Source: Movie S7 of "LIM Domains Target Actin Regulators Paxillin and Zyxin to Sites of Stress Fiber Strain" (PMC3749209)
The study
The authors film living, unperturbed mouse fibroblasts on fibronectin-coated glass by spinning disk confocal microscopy. Stress fibers (contractile actin bundles) sometimes thin and lengthen locally and spontaneously; the authors call these places strain sites. They study zyxin and paxillin there, and test which parts of each protein matter for where it goes.

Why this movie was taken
It belongs to the tests of protein fragments. The cells are zyxin-null (zyxin-/-) fibroblasts expressing two constructs together: full-length zyxin tagged with mCherry, and ZyxLO, a GFP-tagged truncated zyxin containing only its LIM domains. Two greyscale strips show the same small region: zyxin on top, ZyxLO below; brighter means more tagged protein. Actin is not shown. Frames are 10 s apart; the printed clock (min:s) runs from 00:00 to 08:20. No scale bar is shown.

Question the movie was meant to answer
How does the distribution of the LIM-only fragment along stress fibers compare, in place and time, with that of full-length zyxin?

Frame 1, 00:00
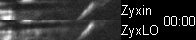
Stress fibers are contractile bundles of actin, myosin II and crosslinkers such as alpha-actinin, anchored through focal adhesions to the fibronectin beneath the cell. Myosin keeps them under tension, so a weak stretch can give way, thinning and lengthening into a strain site. From other work, zyxin gathers at such sites and brings in alpha-actinin and VASP through its N-terminal half, helping to reinforce the actin. Its C-terminal half carries three LIM domains. ZyxLO keeps only these, so this cell tests whether they suffice to place the protein, and with the same timing. The cell makes no zyxin of its own, but full-length zyxin is present alongside, so the movie compares the two rather than showing that the fragment can act alone.

At the start, both proteins occupy much the same structures: dense patches at one end of the region and a tapered oblique plaque near the other, probably focal adhesions. Weaker ZyxLO signal runs as a thin line from a bright streak, probably along a stress fiber, and a diffuse ZyxLO haze lies near the dense patches. The span between patches and plaque holds little of either protein, with no clear local accumulation. Since actin is not shown, fiber thinning cannot be judged directly; any strain site must be inferred from later recruitment.

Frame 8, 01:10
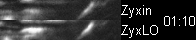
A stretch of stress fiber next to the dense patches has probably just yielded and become a strain site, and full-length zyxin and ZyxLO have both been recruited to it. For the first 50 s the stretch held only weak, fluctuating signal. Both proteins start to rise at 01:00, ZyxLO more visibly as brighter spots, and in the next 10 s zyxin over the stretch rises about 2.5-fold while both form an elongated band at matching positions. That is too fast for new synthesis, so the proteins probably came from a mobile pool and bound sites newly exposed on strained actin. The adjacent fiber brightens toward the plaque in the same step, clearly in ZyxLO and weakly in zyxin, so it probably shares the strain. The LIM domains thus appear to follow zyxin in place and, at this frame rate, in time. The brighter ZyxLO band may only reflect expression or display scaling.

The dense patch in line with the yielding stretch starts to weaken earlier: both proteins there are down by nearly a fifth at 00:50 and by about half at 01:10, whereas the patch beside it drops mainly in the last step. The oblique plaque keeps both. In other work zyxin at adhesions depends on myosin tension (PMC3711034), so the load on that patch was perhaps already falling as the fiber gave way, although movement out of focus could contribute.

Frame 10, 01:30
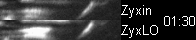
The strain site is still loading: both proteins keep accumulating after the first abrupt step, so the stretch probably continues to yield, or sites already exposed are still filling from the mobile pool. ZyxLO spreads along the fiber toward the oblique plaque in both 10 s steps, faster in the first, and also fills in sideways, perhaps as a neighboring parallel bundle or the rest of a thick fiber is drawn in. Full-length zyxin rises by about half over the same stretch and slightly more in its weaker lower part, so the two still agree in place and roughly in time. The adjacent fiber loads too: its line brightens and lengthens toward the plaque in ZyxLO, with a fainter zyxin counterpart, so the strain probably involves several bundles at once.

That zyxin still rises alongside abundant ZyxLO suggests the fragment does not shut it out of the shared sites. ZyxLO's main band is now largely clipped to white, so its relative gain and plateau there cannot be judged; on the adjacent fiber, where nothing is clipped, each protein's gain over its starting level about doubles between 01:10 and 01:30. The oblique plaque holds its position and shape, so recruitment remains local to the strained bundles.

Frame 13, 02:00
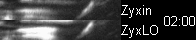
The strain site is now growing mainly in length: the recruited zone extends along the stress fiber in small steps every 10 s. ZyxLO's far edge advances steadily toward the oblique plaque, and its opposite end tapers further toward the dense patches, mostly by 01:50. Full-length zyxin stretches over the same span, with a fainter tail toward the plaque, but its core gets no brighter. The fast loading phase has thus probably passed for zyxin, while slower yielding, or spreading of strain into neighboring actin, keeps exposing sites that both proteins fill. ZyxLO's clipped core cannot show whether it has also leveled off.

Zyxin resolves into two parallel strands, which supports a neighboring bundle, or a split thick fiber, sharing the strain. The thin ZyxLO line on the adjacent fiber also lengthens toward the plaque, with a weaker zyxin counterpart, so perhaps that fiber is being extended too. The plaque stays in place, arguing against drift of the whole region.

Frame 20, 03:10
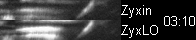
The strain site has passed its peak and is beginning to unload, even as its far end still creeps outward. Full-length zyxin dims along the half of both strands nearer the dense patches, but holds along the plaque-facing half, so its total over the site falls only by about an eighth. ZyxLO, previously clipped to white throughout, thins between about 02:20 and 02:40 and now shows two parallel strands as well, so both proteins occupy the same pair of bundles or halves of a split fiber. Their losses overlap in time, but residual clipping still hides how fast ZyxLO leaves its brightest parts.

ZyxLO's edge nearest the plaque advances mainly until about 02:40, then only slightly, so yielding is slowing. As repair or eased strain removes binding sites, both proteins would dissociate faster than they rebind; spreading over a lengthened fiber probably also dilutes them, since the loss is small and one-sided. The adjacent fiber's ZyxLO line also weakens, mainly on the dense-patch side, with little change in zyxin. The plaque does not dim in either protein, so bleaching is an unlikely cause. That the fragment begins to leave along with zyxin suggests that the LIM domains track release as well as arrival.

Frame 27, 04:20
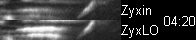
The strain site is still lengthening slowly while zyxin thins out along it: between 03:10 and 04:20 full-length zyxin fades in the half nearer the dense patches, most clearly on the strand farther from the adjacent fiber, but holds in the plaque-facing half, so its total falls by less than a tenth. Recruitment took about 40 s from first rise to plateau, so this decline over minutes is much slower. ZyxLO's strands narrow and the gap between them clears, although their cores are still partly clipped, so its longer-lasting brightness does not show that it binds longer than zyxin.

The faint taper at ZyxLO's plaque end keeps moving outward, while its dense-patch end stays put, so the occupied zone grows by several percent. The fiber is therefore probably still being extended there, or strain is passing to neighboring actin. Slow loss elsewhere probably reflects binding sites removed one by one as the actin is repaired or its strain eases, with dilution along a longer fiber contributing; without actin these cannot be separated. The plaque and the compact zyxin patch at the opposite end stay bright, so the change is local. The fragment still shares zyxin's strands and direction of change.

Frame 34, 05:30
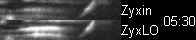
The strain site now releases protein faster for a short time: full-length zyxin changes little until 04:50, then loses about a fifth of what it had gained by 05:20, after which the fall slows again. The two strands also differ more clearly. On the strand farther from the adjacent fiber zyxin fades to a weak band, and ZyxLO drops out of saturation along much of its length, fastest on the side toward the plaque, leaving a shorter, uneven bright core. The strand nearer the adjacent fiber keeps more of both, though it also thins and dims. Each bundle is therefore probably recovering, or losing its strain, at its own rate, and the LIM-only fragment follows that difference. This is stronger evidence for shared release than the earlier clipped signal could give.

ZyxLO's faint end toward the plaque no longer advances, so the site has probably stopped growing there. Some motion continues inside it: zyxin's brightest part on the farther strand moves plaqueward several times farther than the adhesions at the two ends, which shift slightly in the same direction. That part of the fiber is probably still being carried along as the stretch behind it extends, although uneven release could look similar. The plaque keeps its brightness in both proteins, so bleaching is unlikely to explain the loss.

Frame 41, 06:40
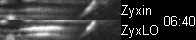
The strain site keeps unloading gradually, with no new burst of recruitment. Full-length zyxin on the strand nearer the adjacent fiber fades further to a low, diffuse band, and the farther strand is weaker still. ZyxLO follows the same direction: on the farther strand its bright core shortens and dims, mainly on the side toward the plaque, and the nearer strand slims, with only part of its core still clipped. Release therefore still differs between the bundles, and along the farther one the plaque-side stretch is probably losing its binding sites first.

The fibers have not come fully to rest. On the adjacent fiber, zyxin's two weak bands are now almost one and a half times as far apart as at 02:30, and the one nearer the plaque has moved toward it, with ZyxLO marking the same place. If these bands ride on the actin, that segment is still lengthening slowly, perhaps while the rest of the fiber contracts to make up the length; binding that shifts along a still fiber is the alternative. The adhesions at both ends also move slightly together, which looks like drift of the region or cell, but is too small to explain the widening gap. The plaque and compact zyxin patch remain bright, so loss stays concentrated at the strain site.

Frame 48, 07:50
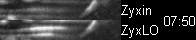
The strain site is still unloading, mainly from its dense-patch end. On the strand nearer the adjacent fiber, ZyxLO's outline withdraws there and its bright core shortens from both sides; full-length zyxin thins to a faint band whose center also moves plaqueward. On the farther strand ZyxLO's core keeps its length but shifts plaqueward, and zyxin's faint maximum shifts with it.

Part of this motion is not specific to the site, because the patches and the oblique plaque also move slightly in the same direction, as the region or cell would by drifting. The farther core moves more than they do, so the strained segment is probably also sliding along as the stretch next to the dense patches extends; loss of binding sites from that end first could add to the effect. Once the common motion is allowed for, the nearer strand's plaque end shows little real advance, and no new burst of recruitment occurs. Both proteins still move and fade together. The compact patch loses ZyxLO more obviously than zyxin, so the two need not change equally at adhesions; the plaque keeps both, which makes bleaching a poor explanation.

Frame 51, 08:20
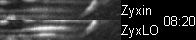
The strain site is still slowly releasing both proteins as the movie ends, and ZyxLO's retreat at the dense-patch end is now clear on the farther strand too. Its bright core shortens there while its plaque-facing end holds. The nearer strand's core softens but keeps most of its length, and zyxin, already faint, falls by a similar fraction of about a tenth. This fits binding sites being lost first toward the dense patches, or the strained segment sliding slightly away from them. The plaque keeps its brightness in both proteins, so bleaching is not the main cause.

Over the whole movie, ZyxLO rose with zyxin in the same 10 s steps, occupied the same strands and declined over the same minutes. On the adjacent fiber, where ZyxLO was never clipped, the two time courses almost coincide: both reach half of their peak gain within about 5 s of each other and keep about half of it at the end. The LIM domains thus probably carry most of the targeting information. Relative amounts and off-rates remain unresolved, because expression is unknown and the main strands were clipped until about 07:30. With full-length zyxin present, independent targeting is not proven. Neither strand has fully cleared, so complete recovery was not captured.

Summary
Stress fibers are contractile actin bundles held under myosin tension and anchored at focal adhesions. Where one yields, zyxin binds the strained stretch and, from other work, helps reinforce it. At 00:00, zyxin and its LIM-only fragment ZyxLO shared adhesion-like patches, and the span between them was nearly empty. Both began to rise beside the dense patches at 01:00, jumped by 01:10 and, in zyxin, reached a plateau by about 01:40, probably from a mobile pool. The adjacent fiber loaded in the same steps. The recruited zone lengthened toward the oblique plaque, fast until 02:40 and slowly until about 04:50, and resolved into two parallel strands. Zyxin's total fell only modestly meanwhile, as it thinned near the dense patches; a faster loss followed from 04:50 to 05:20, then slow unloading to 08:20. ZyxLO shrank from clipped strands to shorter cores, and the strand farther from the adjacent fiber faded sooner. Loading thus took tens of seconds and release minutes, probably as the actin was repaired or its strain eased. The plaque kept both proteins, so bleaching is not the cause. Neither strand cleared completely, and without an actin channel the strain is inferred from recruitment.

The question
ZyxLO follows full-length zyxin closely in place and time. The two share adhesion patches at 00:00, rise together at 01:00 and 01:10, and occupy the same two strands at 04:20. On the adjacent fiber, where ZyxLO was never clipped, they reach half of their peak gain within about 5 s of each other and both keep about half of it at 08:20. The movie therefore answers clearly for location and onset, and fairly well for the course of release; clipping of the main strands and unknown expression still prevent comparison of amounts or off-rates. In a companion movie of the same study, zyxin lacking its LIM domains stays flat at a site where full-length zyxin rises, so the LIM domains appear needed as well. Full-length zyxin is present here, so independent targeting is not shown by this movie; other work reports that zyxin's LIM domains alone suffice for force-induced localization (cited in PMC5477492) and for binding tensed actin (PMC11118565). This is one event in one cell.

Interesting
First, the dense patch in line with the yielding stretch weakens from about 00:30, before the strain site fills. Its load may have been falling before the fiber gave way, which argues against simple competition for protein as the first cause; a focus change is possible. I am moderately sure of the order, but not of the cause. Imaging actin, a tension sensor and a tension-insensitive adhesion marker, or cutting one fiber with a laser, would test it.

Second, neighboring strands load together but release at different rates. Strain may be shared between bundles while repair is local. The difference is fairly clear; repair is a guess. Actin and alpha-actinin imaging with unsaturated exposure, plus photobleaching on each strand, would help.

Third, the strained fibers seem to go on stretching after recruitment ends. All adhesions shift together by a small, equal amount after about 04:00, so drift of the region or cell explains that, but two zyxin bands on the adjacent fiber move apart by about half between 02:30 and 08:00, and the bright band on the farther strand travels plaqueward more than the adhesions do. One segment may lengthen while the rest contracts. Confidence is moderate for the motion and low for the mechanics; photobleached or photoactivated actin marks would show whether the bands ride on the filaments.

